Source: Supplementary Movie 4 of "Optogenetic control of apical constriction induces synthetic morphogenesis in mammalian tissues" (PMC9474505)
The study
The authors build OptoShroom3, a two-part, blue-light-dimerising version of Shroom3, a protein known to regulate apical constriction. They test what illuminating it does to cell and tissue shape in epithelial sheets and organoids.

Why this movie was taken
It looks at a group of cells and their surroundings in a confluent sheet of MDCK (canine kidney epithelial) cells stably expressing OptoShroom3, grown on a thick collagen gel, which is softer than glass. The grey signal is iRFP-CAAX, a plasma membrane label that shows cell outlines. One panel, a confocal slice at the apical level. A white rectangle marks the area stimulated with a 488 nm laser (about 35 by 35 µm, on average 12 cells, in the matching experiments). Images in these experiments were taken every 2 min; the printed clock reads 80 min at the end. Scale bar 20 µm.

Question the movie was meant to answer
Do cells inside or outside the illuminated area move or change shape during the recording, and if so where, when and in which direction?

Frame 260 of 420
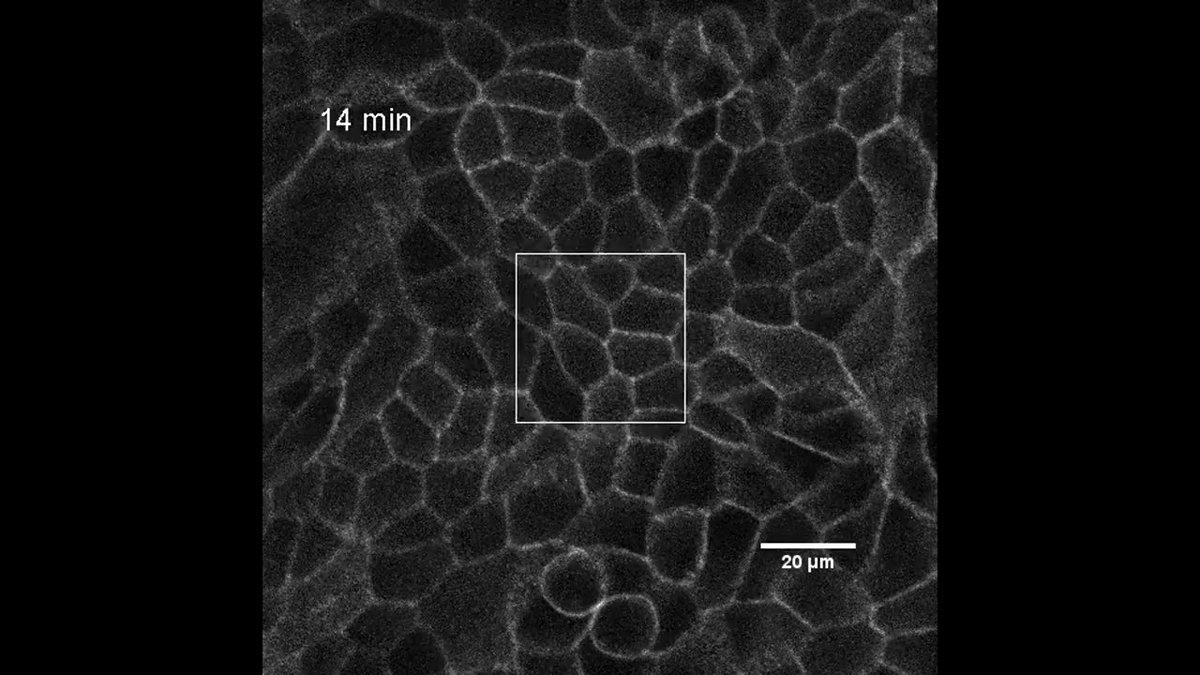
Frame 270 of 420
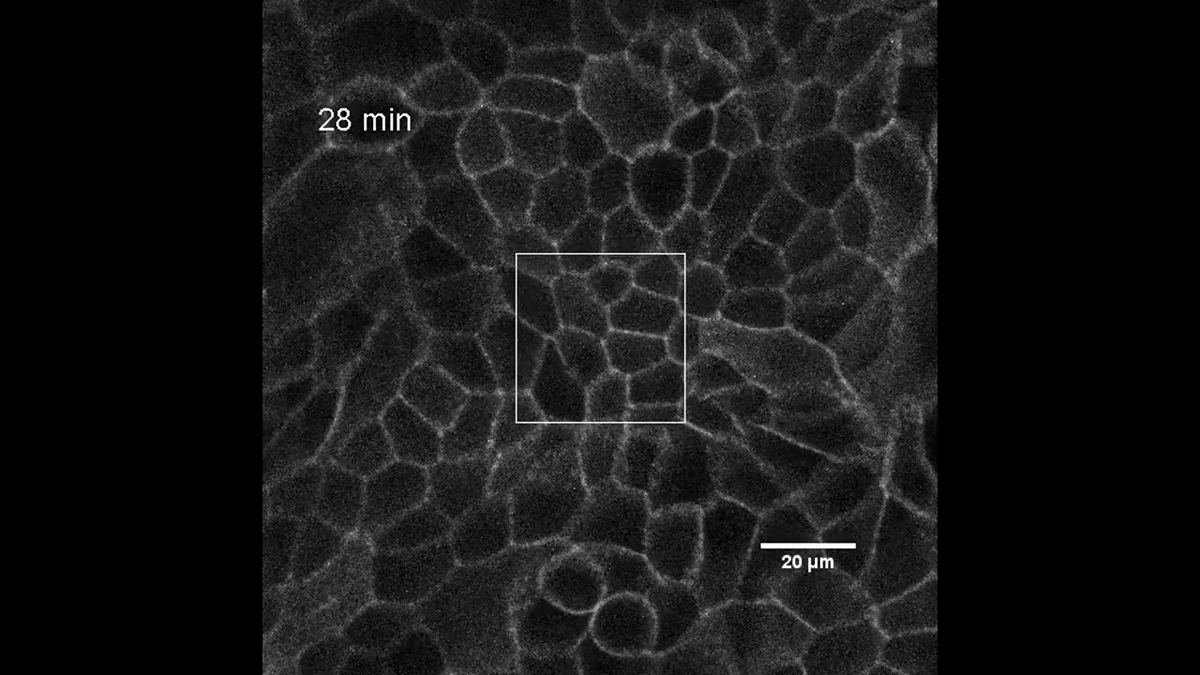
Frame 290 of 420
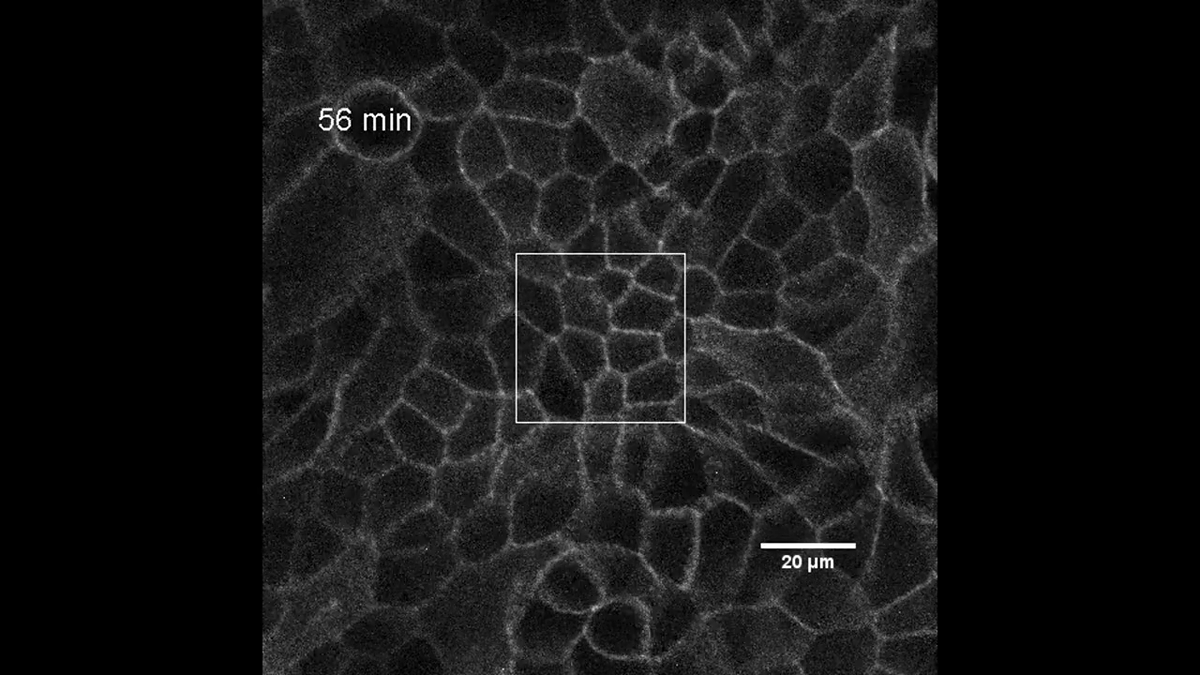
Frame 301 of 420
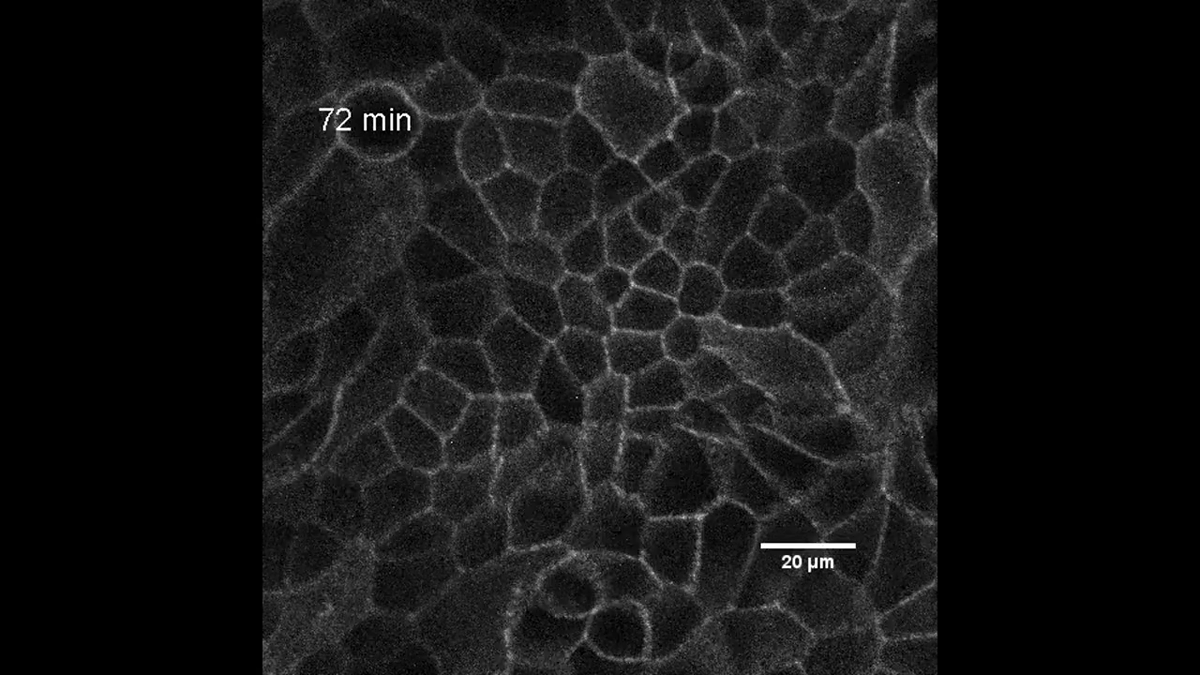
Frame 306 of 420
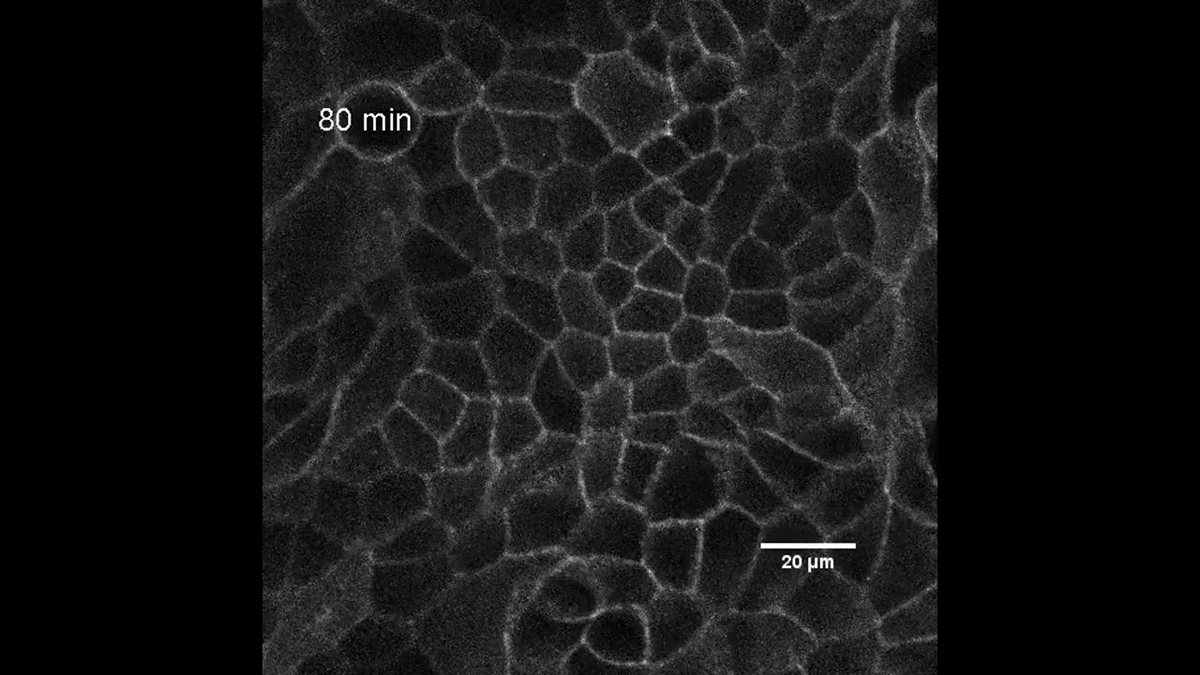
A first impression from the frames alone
Edge cells lying mostly outside the light narrow and recover in step with lit cells. Seen: the small cell is mostly outside the rectangle at 14 min yet is already narrowing. It loses about a third of its area between 14 and 28 min while being carried into the light, then hardly changes although more of it is lit. Several other mostly unlit edge apices lose roughly 5-10% early. Established mechanics predict that passive cells beside a contracting patch are stretched. Inference: partial or scattered light may activate them, tension may trigger their own myosin (contractility passed between cells), or apices may tilt. The fixed rectangle and moving tissue also mean that the dose per cell changes with time.

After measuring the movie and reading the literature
Cells just outside the light also shrink
When a patch of a kidney-cell sheet is lit to make cell tops contract, most cells lying mostly outside but within about 5 micrometres of the marked light also shrink and re-expand afterwards; the source paper already plots such spread on glass and suggests stray light, and this movie cannot prove the cause.

Light should make the cell tops inside a square contract. Do cells lying mostly outside it contract too, and why?

The cause cannot be settled here: no true light profile, no cells without the tool, no myosin channel and no z-stack on collagen. What can be counted is the narrowing itself. During 46-68 min, apical area was below 0.90 of the start in 10 of 10 mostly lit cells, 6 of 7 straddling cells, 5 of 7 near cells with 5% or less lit at the start, and 0 of 16 cells more than 5 um away, in every segmentation setting. All 11 outside cells were recovering after light-off. The reader's small cell was about one-fifth lit at 14 min, already at 0.88, fell to 0.62 by 28 min, then stayed near 0.57; part of the early loss is baseline drift.

Three nearby cells went the other way or barely changed: one grew, and two, including one 28% lit, lost only 8%. Drawn light and distance therefore do not fully predict the response.

Optical flow, which needs no outlines, shows compression to about 9-12 um beyond the box and stretch farther out; a synthetic contraction confined to the box does not produce this. Around two strips in Movie 5, compression overhangs by 6-9 um in all three light periods. In Movie 3, on glass, 7 of 9 near cells shrank by 10% or more, but so did 5 of 14 farther ones, so that contrast is weaker.

The simplest reading is an active zone wider than the drawn line. In one cell in Movie 1, recruitment of the Shroom3 fragment spills 4-6 um past the polygon, close to the 5 um cutoff, and straddling cells may contract as units. Ten of 11 shrunken outside cells narrow radially as well as sideways, which argues against pure passive stretch. The eleventh, never under the box, narrows only sideways, which looks mechanical. Tilt may inflate all values. Contraction triggered by pulling is known in MDCK doublets with another tool, but here 14 of 16 farther cells were radially stretched and none reliably contracted.

The source paper already reports the point: Fig. 2k shows graded, reversible narrowing in layers around the stimulated cells on glass, attributed tentatively to light diffusion. Its collagen figures plot only displacement. What remains is modest detail from one movie: per-cell areas on collagen and a changeover to stretch. The observation holds; the proposed causes, one of them the authors' own, stay undecided.

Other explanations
(1) Passive squeezing plus tilt or change of plane, about 20% as main cause, likely a contributor. For: b1 narrows only sideways; 14 of 16 cells beyond 5 um stretch radially (>1.05), so the sheet is pulled; junctions blur north and south of the box during light; only one apical slice. Against: 10 of 11 shrunken outside cells narrow on both axes; Movie 3's segmentation also shows edge narrowing on glass. Tilt alone would need about 37-53 degrees for 20-40% loss (geometry). (2) Tension-triggered myosin in unlit cells, about 12%. For: lag of several minutes; receiver cells in MDCK doublets contract actively. Against: 0 of 16 cells beyond 5 um shrank, although 14 of them were radially stretched, so pulling alone did not trigger it there; every cell carries the tool; a lag also fits a low dose. (3) Segmentation or overlay artefact, <3%: four settings, independent flow and a synthetic test agree. (4) Box drawn off the real laser field: possible in part (east side strongest), but all four sides compress.

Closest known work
PMC9474505 (opened; source paper): same observation on glass by layers, with stray light offered as cause. Left as new: only the per-cell numbers on collagen, the sharp cutoff near 5 um, and expansion beyond it in 8 of 16 cells, where the paper reports no expanding layer on glass (one movie). PMC10511242 (opened at passages): in optogenetic RhoA MDCK doublets the non-activated cell contracts actively, with a stray-light control; forces rather than apical area, different tool. PMC6006163, PMC4683098, PMC13507329: seen only as search openings, not opened; leads only.

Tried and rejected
Noise and repeated frames: duplicates removed and loops averaged; flow before light within 0.7%. Measurement blur across the box edge: synthetic test. 'They shrink only because they are carried into the light': not the whole account, as 6 of 7 near cells with <=5% lit area at the start were already below 0.95 at 18 min; b1 was never in the box and b2 at most 3%. Uniform drift or focus loss: 0 of 16 cells beyond 5 um shrank, 8 of 16 grew by more than 5%. My first wording that b1 and b2 were both never under the box, and lay beyond the mCherry spread, was wrong: those were centre distances; their nearest edges are 3-5 um out. A first robustness run returned no output and was repeated. Excluded as poorly outlined: t1-t3, w3, w4, e4, b4, b7-b9, s5, ex, f6 and the broad cell; some of these, including the broad cell, appear to expand, so leaving them out does not favour shrinkage outside. In Movie 3 one distant cell that jumped to 0.55 (probable tracking failure) and one duplicate were dropped.

